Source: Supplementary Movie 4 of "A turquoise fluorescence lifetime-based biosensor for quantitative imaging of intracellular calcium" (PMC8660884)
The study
The authors build a genetically encoded calcium sensor, Tq-Ca-FLITS, whose fluorescence lifetime depends on calcium, and use it to measure calcium concentrations in cultured cells and human organoids.

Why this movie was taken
It applies the sensor to transendothelial migration, the passage of white blood cells through the vessel lining. Primary human umbilical vein endothelial cells (HUVECs), transfected with plasma membrane targeted Tq-Ca-FLITS and treated with TNF-α, are kept under flow. Human neutrophils labelled with Calcein Red-Orange are injected into the flow. Left panel: fluorescence intensity, sensor in cyan and neutrophils in red. Right panel: calcium concentration (µM) calculated from the sensor's lifetime, false colour from blue (low) to yellow (0.30); a white outline marks the location of a neutrophil. Widefield lifetime microscopy, one lifetime stack about every 13.5 s, alternating with a red image; the printed clock (min:s) runs from 00:00 to 12:03. Scale bar 25 µm.

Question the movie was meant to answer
What does calcium in the endothelial cell do, at the neutrophil's location and elsewhere, while neutrophils interact with the endothelium?

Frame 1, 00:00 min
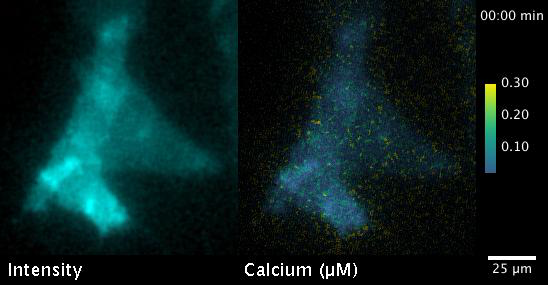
A TNF-α-inflamed endothelial cell is at rest here, with no labelled neutrophil in view. It spreads through several tapering arms. Its neighbours are mostly dark, probably because they did not take up the sensor, so the cell's outline does not mark the edge of the monolayer.

In other work, TNF-α makes endothelium display E-selectin, ICAM-1 and VCAM-1. Neutrophils arriving in flow roll, arrest through their integrins, crawl, and then squeeze between or through endothelial cells. Engaged adhesion receptors and neutrophil-derived mediators can raise endothelial calcium, by IP3-driven release from the ER and by entry across the plasma membrane. Calcium–calmodulin then activates myosin light-chain kinase, and the resulting contraction can loosen junctions. The experiment asks whether such a signal stays beneath the neutrophil or spreads through the cell.

Tq-Ca-FLITS, held at the plasma membrane, reports the calcium just beneath it. Nearly the whole cell reads low, below about 0.1 µM, as expected when pumps keep resting calcium down. The brightest patches, in the lower arms, read just as low, so they probably reflect folded, overlapping or sensor-rich membrane. Scattered high pixels extend into the sensor-poor background, marking photon noise rather than local calcium sparks.

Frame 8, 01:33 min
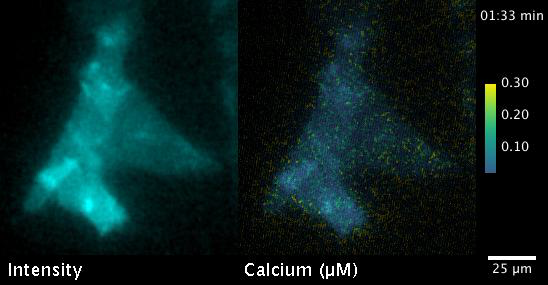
The first neutrophils reach the endothelium but do not stay. At clock 00:53, two Calcein-labelled cells appear, one over the dark neighbouring area and one at the tip of the side arm, and by 01:06 both are gone. Both are drawn out along the same axis, to about 15–18 µm long, as if carried that way during the exposure, so they were probably rolling or briefly tethered, perhaps on selectins. Images 13 s apart cannot rule out cells simply passing in the flow, and neither shows firm arrest or crossing.

The endothelial cell keeps its calcium low throughout, including in the touched arm, where the scattered high pixels stay within the noise. So this brief visit triggers no lasting calcium rise, though a spike shorter than the sampling interval could be missed.

Meanwhile, the membrane where the upper arm joins the body gathers into sharper ridges, already emerging by 00:26, before these neutrophils appear. This is probably actin-driven ruffling or folding, and it proceeds without a detectable calcium rise.

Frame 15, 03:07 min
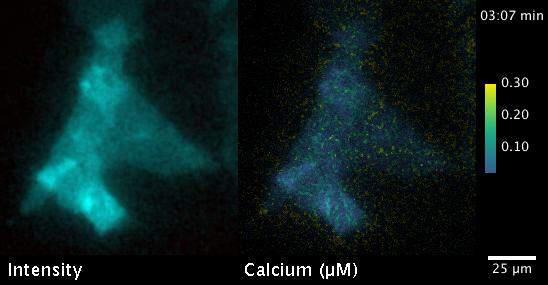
The endothelial cell stays quiet between visits: no labelled neutrophil is seen on it, and its calcium stays near the resting level in the body and all its arms. The few higher pixels change place from one image to the next and lie mostly where sensor is sparse, so they are still noise. The earlier brief contact has therefore left no delayed calcium response within two minutes, and this stretch serves as a baseline for later arrivals.

The membrane does keep remodelling where the upper arm joins the body. Slanting ridges sharpen by about 02:00, then gather by 02:13–02:40 into a compact, sensor-rich fold at the cell's edge, which persists. Turnover within a minute suits actin-driven ruffling, though a neighbour sliding over or under the edge could also fold it. The fold reads as low in calcium as the rest, so its brightness probably reflects stacked membrane, and the remodelling needs no sustained calcium rise.

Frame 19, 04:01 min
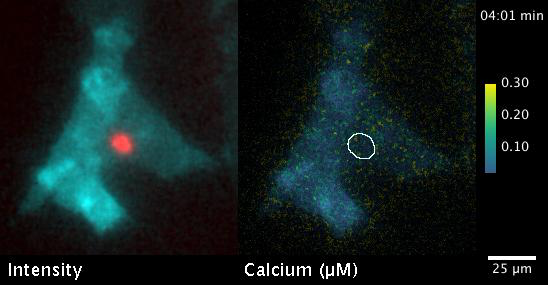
A neutrophil has now reached the endothelial cell itself, meeting it where the side arm leaves the body. A compact, Calcein-labelled cell about 12 µm across is there at 04:01, its first image on this cell. The barely visible trace at the same spot at 03:47 is probably carry-over between successive images rather than a first contact, so the neutrophil landed and held within one sampling interval. Its rounded shape suggests early tethering or arrest rather than crawling, but one clear image cannot separate firm integrin adhesion from a pause in rolling, or show that it has begun to cross.

The endothelial cell has not answered with a visible calcium rise. The membrane inside the neutrophil's outline, where the sensor signal is weak, shows no cluster of high values, and the body and arms stay near rest. Any signalling so far is therefore too small, brief or early to detect.

The fold at the upper arm stretches into a ridge along the cell's edge by 03:34 and spreads and dims by 03:47–04:01, a change begun before the neutrophil is seen, so that remodelling is probably spontaneous.

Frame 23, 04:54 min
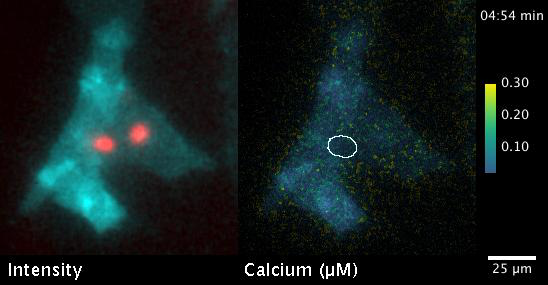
The first neutrophil has firmly arrested and is crawling. It stays in every image and moves about 10 µm from the base of the side arm onto the endothelial body, at roughly 11 µm/min, becoming slightly oval, so it was not merely pausing in a roll. Two faint, broad Calcein smears over the dark neighbouring area at 04:14 and 04:27 are probably cells passing in the flow. The later one is drawn out across the crawling path, so if it marks the flow axis, the neutrophil is walking rather than being dragged. Elsewhere, Mac-1 binding ICAM-1 supports such crawling. Nothing yet shows crossing.

A second compact neutrophil appears at 04:54 over the side arm's base, about 18 µm away. It has been there for no more than one image, so its hold is untested.

The endothelial cell's calcium remains near rest beneath the crawling neutrophil, around the newcomer (not outlined) and elsewhere. Arrest and nearly a minute of crawling therefore trigger no detectable sustained rise.

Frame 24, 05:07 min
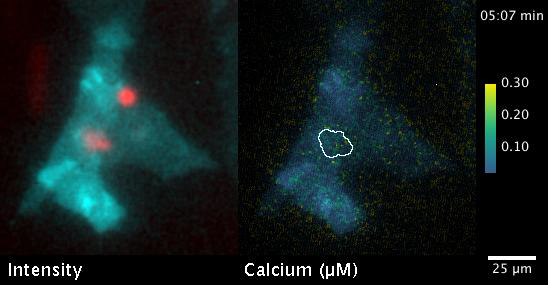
The first neutrophil is changing from crawling to spreading, which may be the start of its crossing. Its compact, slightly oval body has become a broader, dimmer, irregular shape, with a pale, diffuse part ahead in the crawling direction and a brighter remnant behind. Flattening would thin the Calcein-filled cytoplasm, as when a neutrophil pushes its front under the endothelium while its rear stays above. A broad lamella on top of the endothelium, or a slight focus change, could look similar, so crossing is not yet established.

The second neutrophil was probably only tethered. Its former site is vacated, and a round cell now sits about 20 µm away, near the upper arm. If it is the same cell, it moved far faster than the crawler, as in rolling, and roughly along the axis of a long Calcein streak left by a cell in the flow. It could also be a new arrival.

Endothelial calcium stays near rest, with only scattered high pixels inside the outline, so spreading has not evoked a detectable rise.

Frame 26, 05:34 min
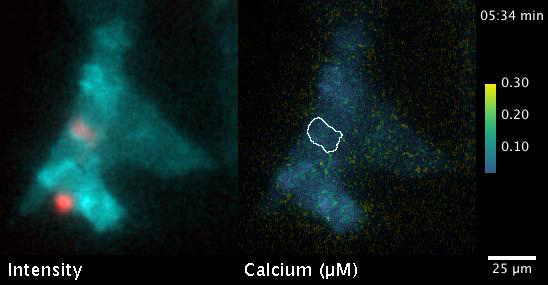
The spreading neutrophil has probably now passed beneath the endothelium. Its bright rear remnant is gone by 05:21, and by 05:34 the whole cell is a dim, elongated shape that has moved about 7 µm further the same way, toward the edge of the endothelial body. The rear joining the front fits completed crossing, with the flattened cell crawling underneath. Calcein intensity alone cannot prove this, or tell a route through the cell from a hidden junction.

The neutrophil near the upper arm has left by 05:21, so it too was only loosely tethered. A round, bright one sits between the lower arms at 05:34. A cell rolling with steady flow could not first move toward the upper arm and then back, so these are probably not all one cell.

Endothelial calcium stays low inside the outline and through the body. The side arm looks somewhat more speckled, but its sensor signal is weak, so this may be noise.

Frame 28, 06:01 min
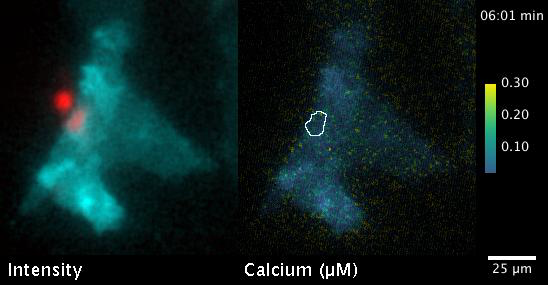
The first neutrophil keeps crawling while pulling in its trailing part. Its centre moves about 7 µm, around 15 µm/min, toward the edge of the endothelial body. The elongated tail visible at 05:34 fades by 05:48, leaving a compact oval at 06:01, probably through actomyosin-driven rear retraction. Although it has recompacted, it stays as dim as when it was spread, and much dimmer than a round neutrophil just arrived beside it. Spreading alone therefore explains the dimness poorly. The sensor-bearing membrane over it is also slightly brighter than it was before the neutrophil came, as if folded around or lifted by it. Both suit a cell under the endothelium, but a flattened cell on top, a focus change or loss of dye is not excluded.

The neutrophil between the lower arms shifts about 6 µm by 05:48, suggesting slow rolling or crawling, then is gone. The newcomer at 06:01 sits about 47 µm away along the flow axis marked by the earlier streaks. The same cell could have let go and rolled there at about 3.5 µm/s; a fresh arrival is equally possible.

Endothelial calcium stays near rest beneath and behind the crawler, and the side arm's speckling does not develop into a sustained rise.

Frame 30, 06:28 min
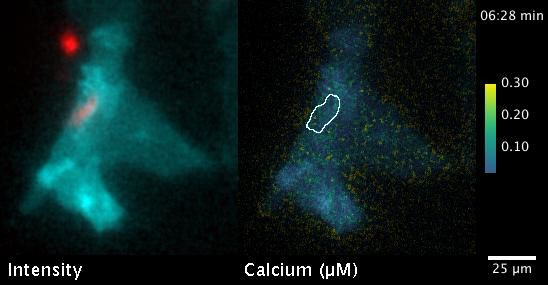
The crawling neutrophil turns and polarises. Instead of continuing toward the edge of the endothelial body, it stretches from an oval into a narrow, slanted shape, and its centre moves about 7 µm inward and toward the upper arm, at roughly 15 µm/min. Actin assembly at a new front probably steers it; the cue is not visible. It stays dim, and the sensor-bearing membrane along it brightens by roughly a fifth. In a closely similar HUVEC assay, neutrophils beneath the endothelium deform more and turn more often than those on top (PMC8167051), so the shape and the turn lean toward a cell underneath without settling it.

The bright neutrophil beside it is probably rolling. It stays round and moves about 14, then 17 µm between images, over 1 µm/s, across the dark neighbouring area along the upper arm. Its course follows the axis of the earlier streaks and gives the likely direction of flow. The crawler's turn is partly downstream, but its pace is far slower, so it still moves on its own grip.

Endothelial calcium remains near rest inside the crawler's outline. The side arm's scattered higher pixels form no coherent rise, so repolarisation evokes no detectable sustained signal.

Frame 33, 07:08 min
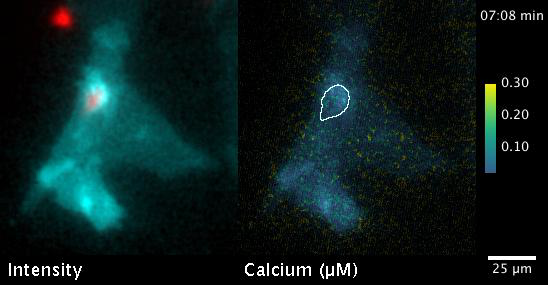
The endothelial cell is now gathering membrane around the crawling neutrophil, which is stalling at the base of the upper arm. Sensor-rich membrane builds up from 06:41 and by 07:08 forms a bright crescent hugging the neutrophil's leading side, while sensor brightness at the site rises by about a third. The neutrophil advances about 5, then 3, then less than 1 µm between images and rounds into a pear shape with a tapered rear. In other work, endothelial cups and domes rich in ICAM-1 and actin enclose adherent neutrophils (PMC2250804), so this may be one. A neutrophil pushing up folds from beneath is equally possible, and this site also ruffled without neutrophils.

The sensor also shines more when it binds calcium, but its lifetime within the outline still reads about 0.06 µM and becomes less noisy, so the crescent reports accumulated membrane, not calcium. The side arm's scattered high pixels remain noise.

The bright neutrophil that was rolling brakes from about 7 to 2 µm between images alongside the upper arm. It may be starting to arrest through its integrins, or pausing on tethers.

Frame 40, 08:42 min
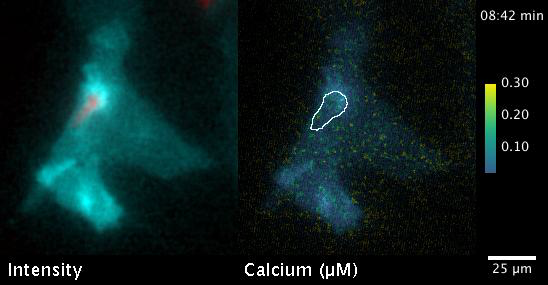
The neutrophil remains caught at the base of the upper arm, then begins to reach back the way it came. It rounds up slightly by 07:35. From about 08:02 its narrow end lengthens by some 7 µm along the body's edge toward the lower arms, while its broad end stays put or slips back about 3 µm. A trailing tail stretches when the front advances, so this is more likely a new protrusion, perhaps the start of a polarity reversal driven by actin at the former rear. The sensor-rich membrane persists around the broad end, so the neutrophil may be held or squeezed there, but a cup and pushed-up folds still look alike.

The bright neutrophil alongside the upper arm only pauses: it creeps about 2 µm by 07:21, then moves off past the field edge in the flow direction, so its tethers never became a firm arrest. A neutrophil entering at the far edge by 08:42 is too distant to assess.

Endothelial calcium stays near rest inside the outline and beyond, so prolonged, shape-changing contact evokes no detectable sustained rise.

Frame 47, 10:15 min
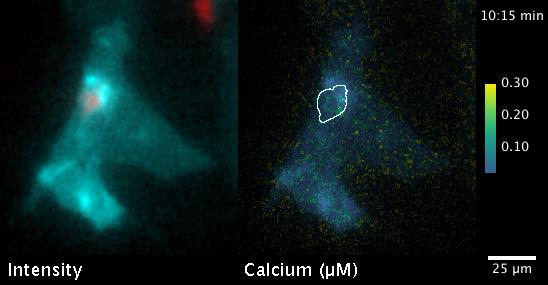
The neutrophil at the base of the upper arm gives up its backward reach. Its narrow end stays extended until about 09:49, then shortens, and by 10:15 the cell is compact and broad, its far side about 3 µm further toward the upper arm. The body does not follow the narrow end, so polarity does not reverse in this interval. An exploratory front that failed, or a uropod pulled in by actomyosin, would both look like this.

The endothelial membrane keeps reorganising around it: from about 09:22 a second sensor-rich focus forms ahead of the neutrophil, at the cell's edge. An actin-supported cup or folds pushed up by the neutrophil could explain it.

Over the dark neighbouring area, a round neutrophil barely moves, about 2 µm, between 09:08 and 09:22. By 09:35 a round cell, probably the same one, lies about 80 µm downstream, and it is gone by 09:49. A tether that held for seconds and then broke, freeing the cell to roll at about 6 µm/s, would explain this. The neutrophil at the far edge creeps gradually into view and lengthens; it is as dim as the crawler and probably crawling.

Endothelial calcium stays near rest within the outline, including the brighter membrane, so neither the retraction nor the gathering needs a detectable sustained rise.

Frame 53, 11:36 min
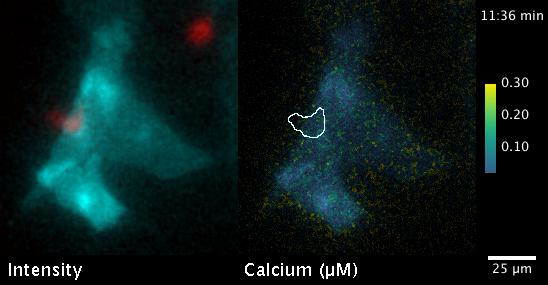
The neutrophil finally breaks away from the base of the upper arm and turns back. It rounds up by 10:29, then from 10:42 lengthens toward the lower arms, and its body follows, fastest until about 10:56, at roughly 30 µm/min, for a total of about 16 µm. This course runs opposite to the way the rolling neutrophils were carried, so the neutrophil is probably pulling itself upstream rather than drifting. The earlier backward reach along the same edge may have been an exploratory front for this move. From about 11:09 it extends a lobe sideways over the endothelial cell's edge, probably a new actin-driven front. By 11:36 it straddles the presumed border with a dark neighbour, perhaps probing a junction, but whether above or beneath is unclear.

Behind it, the gathered endothelial membrane relaxes into a broader patch, losing about a fifth of its sensor brightness, and only a slight brightening accompanies the neutrophil at its new position. Contact probably helped maintain the gathering, as a cup or pushed-up folds.

The far neutrophil advances until about 11:22 and rounds up, consistent with crawling.

Endothelial calcium stays near rest inside the outline, at the vacated site and elsewhere, so neither departure nor edge contact evokes a detectable sustained rise.

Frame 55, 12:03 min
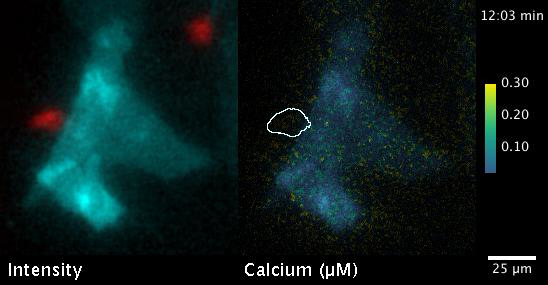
The neutrophil completes its move off the labelled endothelial cell and onto the dark area beside it. Most of its Calcein-filled cytoplasm has flowed into the outer lobe by 11:49, leaving a small trailing part on the endothelial edge. By 12:03 that part has been pulled in and the neutrophil is a compact oval, its centre about 12 µm further out than at 11:36, having moved at roughly 26 µm/min. A new front followed by actomyosin-driven rear retraction would explain this order. The two-lobed shape at the edge suits squeezing through a junction, but crawling across the border could look similar. Its Calcein signal is about as low as it was on the labelled cell and never returns to that of the round cell that first landed. The dimness therefore travels with the neutrophil, as expected if it stays beneath the monolayer, although lasting flattening or lost dye would do the same.

The endothelial edge closes the episode smooth, without a visible gap. Calcium along it and through the body stays near rest; the outline now covers sensor-poor membrane and says nothing about the neighbour's calcium. Across about eight minutes, arrest, crawling, membrane gathering and departure evoked no detectable sustained rise, local or cell-wide, though brief spikes could be missed.

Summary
TNF-α-inflamed endothelium captures neutrophils from flow, and the membrane sensor asks whether the endothelial cell answers with calcium. At rest (00:00), its calcium is low. Neutrophils visit briefly at about 00:53, then one settles where the side arm meets the body (04:01) and crawls at roughly 11 µm/min. It flattens and dims from 05:07, recompacts by 06:01, then turns toward the upper arm. From 06:41 to 10:15 it lingers there while the endothelial cell gathers sensor-rich membrane around it. It reaches backward and retracts, then turns back upstream from about 10:42 and moves off the labelled cell by 12:03. Integrins and actin-driven protrusion with rear retraction probably power this, as in other work. Several other neutrophils only tether, roll or pause, and those that roll all move the same way, giving the flow direction. The neutrophil's sudden dimming lasts through every later shape and even off the labelled cell, which favours passage beneath the endothelium at about 05:07–05:34, but crossing is not proven. The endothelial cell stays near resting calcium throughout.

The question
For this one labelled cell, the answer is no detectable sustained rise. During arrest (04:01), crawling (06:01), prolonged contact (08:42) and departure (12:03), calcium stays near 0.06–0.07 µM by the colour scale, both where the neutrophil lies on the labelled cell and across its body. The 00:00 frame and the quiet stretch to 03:07 give the same baseline. The gathered membrane reads no higher than before it formed; a local shift of 0.02 µM lasting several images should have stood out. The sensor can report a rise: in the paper's Supplementary Movie 3, histamine drives it far above rest for about 40 s through much of two endothelial cells. A response of that size and length would not have been missed here. This differs from reports of endothelial calcium transients during transmigration, although such responses vary with leukocyte type and cytokine treatment (PMC5031128). Sampling every 13.5 s could miss spikes, the side arm is noisy, and unlabelled neighbours report nothing. If the neutrophil crossed at 05:07–05:34, it did so without a lasting signal; if it crossed elsewhere or not at all, calcium during transmigration remains open.

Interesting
First, the endothelial cell gathers membrane around the lingering neutrophil (08:42), then relaxes it after departure. This could be an ICAM-1-linked docking cup or folds pushed up from beneath; the same site also ruffled beforehand. I am fairly sure of the association, unsure of the cause. Confocal z-stacks with LifeAct and ICAM-1 labels, plus ICAM-1 blockade, would test it.

Second, the neutrophil lingers for minutes, reaches backward, retracts, and only later reverses, crawls upstream and leaves over the cell's edge. It may be searching for a path: in a similar HUVEC assay, neutrophils beneath the endothelium deform and turn often as they steer around focal adhesions (PMC8167051). On top of it, too, they can crawl upstream, which needs endothelial ICAM-2 (PMC10503216). The path is clear, the purpose speculative. Labels for VE-cadherin and focal adhesions would show what it meets, and blocking ICAM-2 would test the upstream crawl.

Third, the neutrophil dims within one image at 05:07 and stays dim when it rounds up and when it leaves, while round neutrophils arriving later are bright. Lasting passage beneath the endothelium explains this best; flattening, focus or dye loss could contribute. My confidence is moderate. Three-dimensional imaging with an apical-only neutrophil surface label would distinguish them.

